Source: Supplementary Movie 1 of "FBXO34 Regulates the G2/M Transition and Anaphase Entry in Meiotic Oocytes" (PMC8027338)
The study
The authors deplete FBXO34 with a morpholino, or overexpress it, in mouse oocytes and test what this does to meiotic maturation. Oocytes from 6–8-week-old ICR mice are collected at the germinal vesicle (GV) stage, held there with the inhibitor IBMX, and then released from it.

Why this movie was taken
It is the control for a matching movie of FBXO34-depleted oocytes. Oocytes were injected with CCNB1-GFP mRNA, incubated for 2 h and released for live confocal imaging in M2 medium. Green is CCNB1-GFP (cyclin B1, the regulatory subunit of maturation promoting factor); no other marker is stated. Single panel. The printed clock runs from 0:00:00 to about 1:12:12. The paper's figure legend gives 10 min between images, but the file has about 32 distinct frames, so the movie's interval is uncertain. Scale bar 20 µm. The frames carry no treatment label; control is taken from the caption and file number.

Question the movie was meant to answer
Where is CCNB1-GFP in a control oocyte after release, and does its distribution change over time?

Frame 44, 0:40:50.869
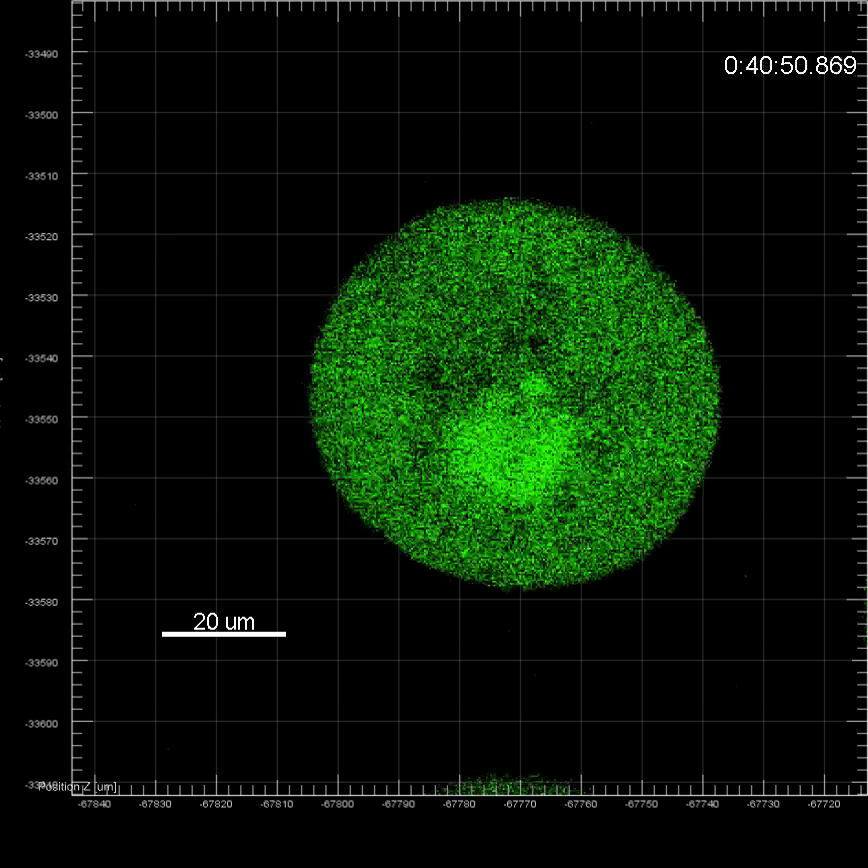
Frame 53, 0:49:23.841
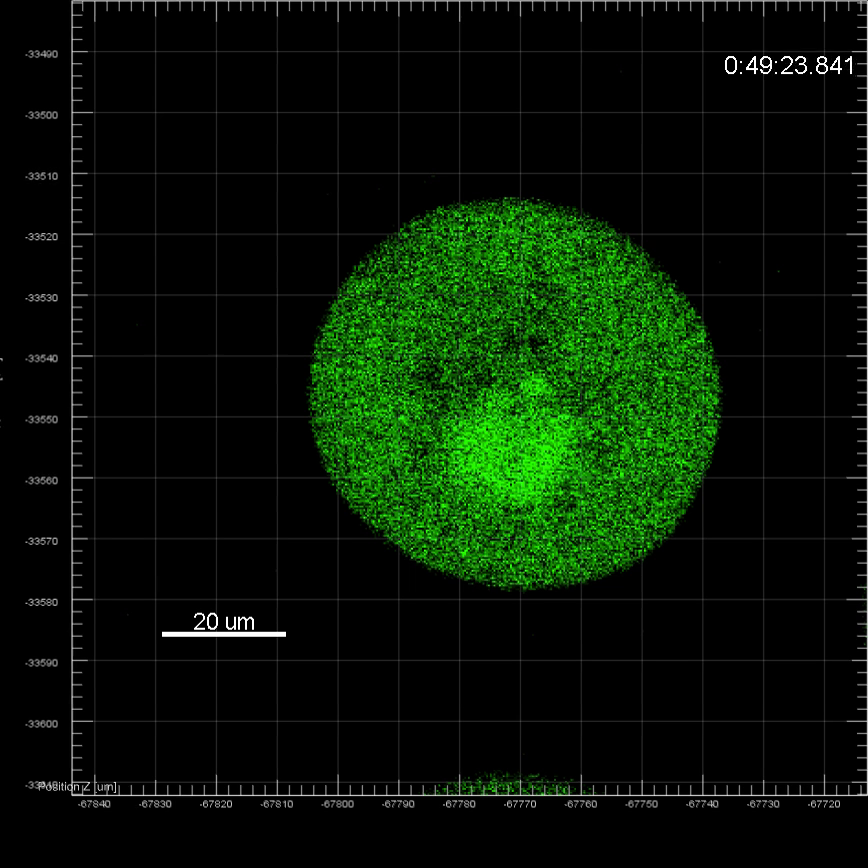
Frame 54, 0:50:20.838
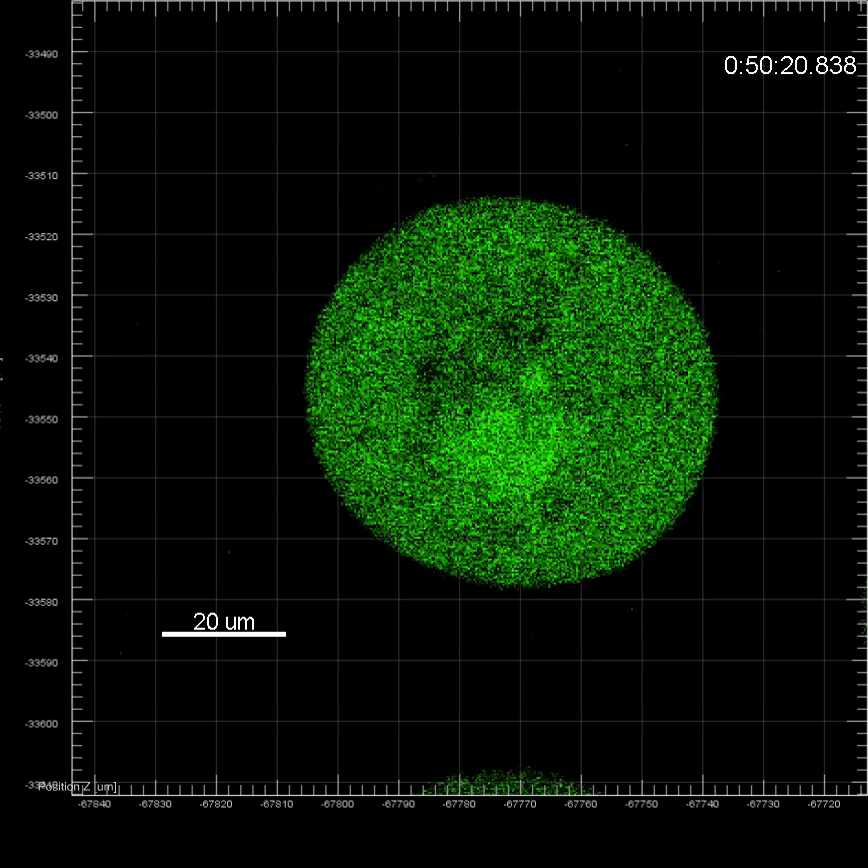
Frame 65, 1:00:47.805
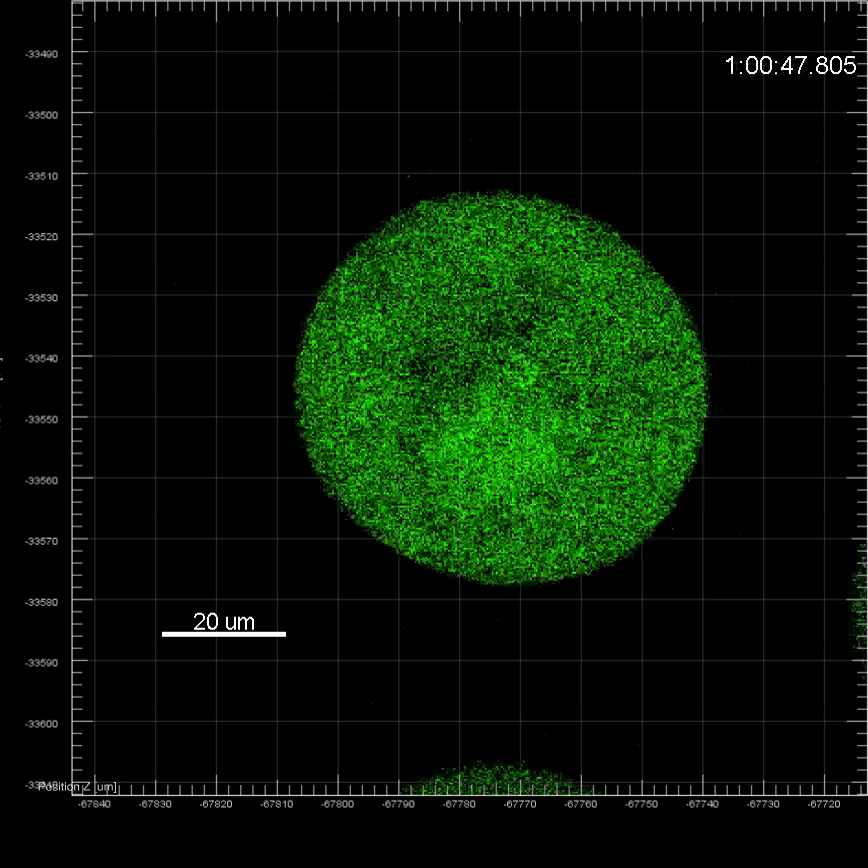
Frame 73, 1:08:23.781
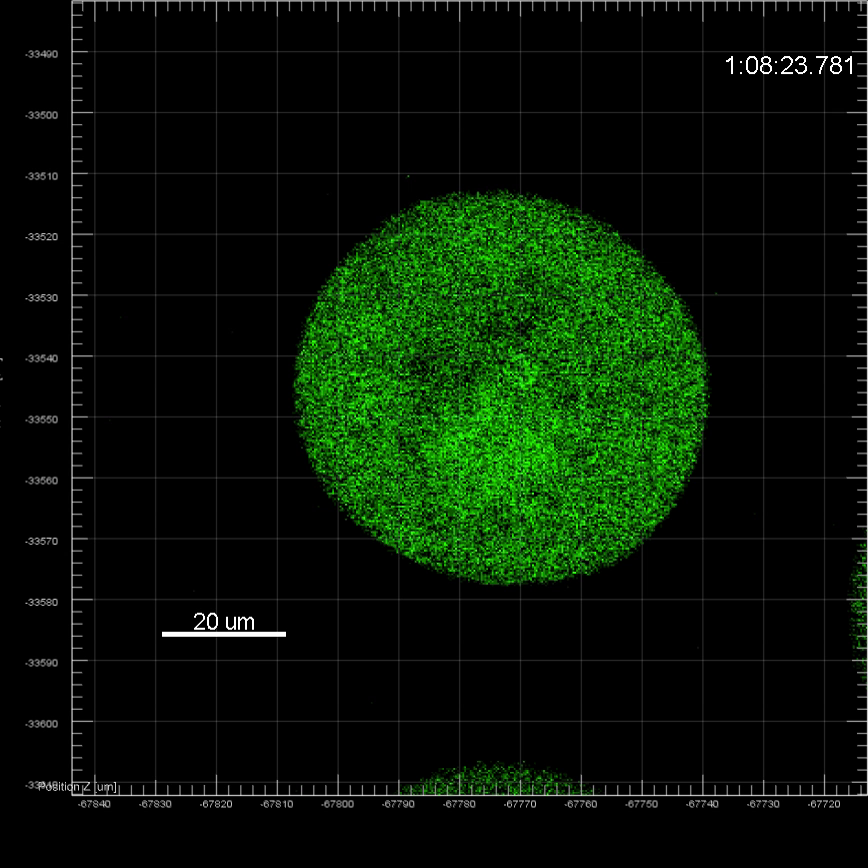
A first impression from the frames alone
CCNB1-GFP excess lasts about 30 minutes after the nuclear boundary fails. Frames: four apparently independent scans show a borderless excess falling from about 1.7 to 1.5, 1.4 and 1.3 times the cytoplasm. Established knowledge: a freely diffusing protein of this size should even out over about 20 µm within around a minute. Inference: cyclin B1 binds weakly near chromosomes or nascent microtubules, or the former nucleoplasm stays an organelle-poor zone that is only slowly invaded, so that more of its volume is open to the reporter. The second idea needs no cyclin B1-specific mechanism and would make this a readout of how fast nucleoplasm and cytoplasm remix.

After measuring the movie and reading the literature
Cyclin B1 lingers where the nucleus was
In both filmed mouse egg cells (2 of 2), tagged cyclin B1 stayed concentrated where the nucleus had been for about 20 to 30 minutes after the nuclear outline blurred, fading in place rather than spreading; the cause was not tested.

The tests that would give the cause cannot be run here: an inert tracer, an envelope, organelle or DNA marker, and photobleaching recovery are all missing. What follows is a confirmed observation with an undecided mechanism.

When a mouse oocyte resumes meiosis, cyclin B1 floods the nucleus and the envelope then breaks down. In the control, CCNB1-GFP does not even out at once. The file has only eight real scans. In the last four, with no nuclear border, the region is 1.70, 1.47, 1.38 and 1.30 times the cytoplasm, against at most 1.04 in matched random patches. The FBXO34-depleted oocyte does the same, at 1.74, 1.23 and 1.15, although its last scan is marginal against a small-patch null. That is 2 of 2 oocytes, one per group, so no FBXO34 effect is claimed. A neighbour that kept its nucleus shows a dark nucleus and steady cytoplasm, which argues against drift in gain.

The excess does not spread as it fades. In the control, Gaussian sigma stays at 5.8-6.4 um while fitted excess falls by more than half. In the other oocyte, sigma narrows from 5.8 to 4.6 um. Free diffusion should widen it; that is rejected for these two cells. The narrowing also counts against a zone of fixed size. A compact spot sits at the edge in both cells, clear in two of four control scans and marginal in two.

By inference I prefer an organelle-poor remnant of nucleoplasm that is invaded or emptied, plus a bound part (0.45). Binding near chromosomes (0.3) and a leaky residual envelope (0.2) remain; artefact is unlikely (0.05). Against a simple mixing story, cytoplasmic signal does not return to its pre-entry level afterwards, so degradation or display scaling may contribute. Early ratios also exceed what volume exclusion gives for tubulin in worms.

The paper reports entry before breakdown and nothing about residence afterwards in the passages read; Figure 3C shows a faint late patch in both groups without comment. Its Figure 1B shows no obvious lingering of another nuclear protein, FBXO34-MYC, at GVBD, which gives weak evidence against a general effect.

The nearest paper I opened shows tubulin and an inert GFP tetramer concentrating in the former nuclear volume of worm oocytes. Fly cyclin B is enriched in the spindle region after breakdown. What is left as new is small: a timed, non-spreading decay of cyclin B1-GFP in two mouse oocytes.

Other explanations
1. Cyclin B1 binding near chromosomes or spindle matrix explains most of it (about 0.3). For: human cyclin B1-GFP binds mitotic chromosomes; fly cyclin B is enriched in the spindle region after envelope breakdown without microtubules; compact spot in both oocytes and narrowing in Movie 2. Against: most of the Movie 1 excess is diffuse over the nuclear footprint; no DNA marker.
2. Residual envelope or fenestrated ER leaks slowly (about 0.2). For: one scan before border loss the nuclear section is smaller and less saturated (18,653 to 15,569 px) and Figure 3C is mottled at 40 min; unchanging width also fits a leak. Against: no border visible in the four later Movie 1 scans. Not excluded without an envelope marker.
3. Display, focus or repeated frames (about 0.05). Against: within-scan agreement, Movie 1 patch null, low late saturation in Movie 1, repeat, steady neighbour, stable cell section (127,973 to 129,735 px). Out-of-plane remnant not fully excluded.
4. Free diffusion alone: rejected for these two oocytes. Even 0.01 um2/s would widen a 7 um spot to 9.2 um in 30 min, not seen. The one-minute mixing time is an estimate from assumed diffusion, not measured.

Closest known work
Nearest: PMC11222656 (opened in passages). C. elegans oocytes: tubulin-sized soluble proteins, including a GFP tetramer, concentrate in the nuclear volume at GVBD and stay to metaphase I; enclosed by ER sheets; organelle volume suffices to explain it; size- and charge-dependent. Same: lasting soluble enrichment in former nuclear space. Differs: worm, not cyclin B1, inward movement rather than a draining nuclear pool.
PMC6261614 (opened in passages): fly embryos, cyclin B enriched in the spindle matrix after breakdown, no dextran barrier.
PMC3594322 (opened in passages): human cyclin B1-GFP on mitotic chromosomes.
PMC5394759 (opened in passages): mouse oocytes, cyclin B1-GFP every 10 min, nuclear accumulation; no post-GVBD retention in passages read; figures not viewed.
PMC6416240 (opened in passages): mouse oocyte cyclin B1-Venus destruction; its Figure S3D localisation not viewed.
Unopened, recalled lead: Marangos and Carroll 2004, cyclin B1-GFP on chromatin in mouse oocytes; not returned by search.
Left as new: a timed, non-broadening decay of cyclin B1-GFP in 2 mouse oocytes.

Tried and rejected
Bleaching or gain: neighbour steady, 82.5 to 87.8. Frame duplication: corrected to real scans. Clipping and region choice: trend unchanged. First Movie 2 null failed, 1 valid patch; repeated with smaller patches, last scan marginal. Earlier half-maximum areas used unregistered frames (Movie 1 251, 240, 268, 250; Movie 2 256, 216, 157 um2); redone with registration, the Movie 2 narrowing remains. The first spot mask missed the Movie 1 spot and was corrected. Decay plateau not determinable from four points. FBXO34 effect: n=1 each, not claimed. Against a simple release: Movie 1 cytoplasm was 112 before, 87 on entry and only 90-94 afterwards; Movie 2 128, 108, 109-111. The released pool is not seen to return, so degradation or display scaling also acts and fading is not pure mixing. Movie 3 unsuitable.

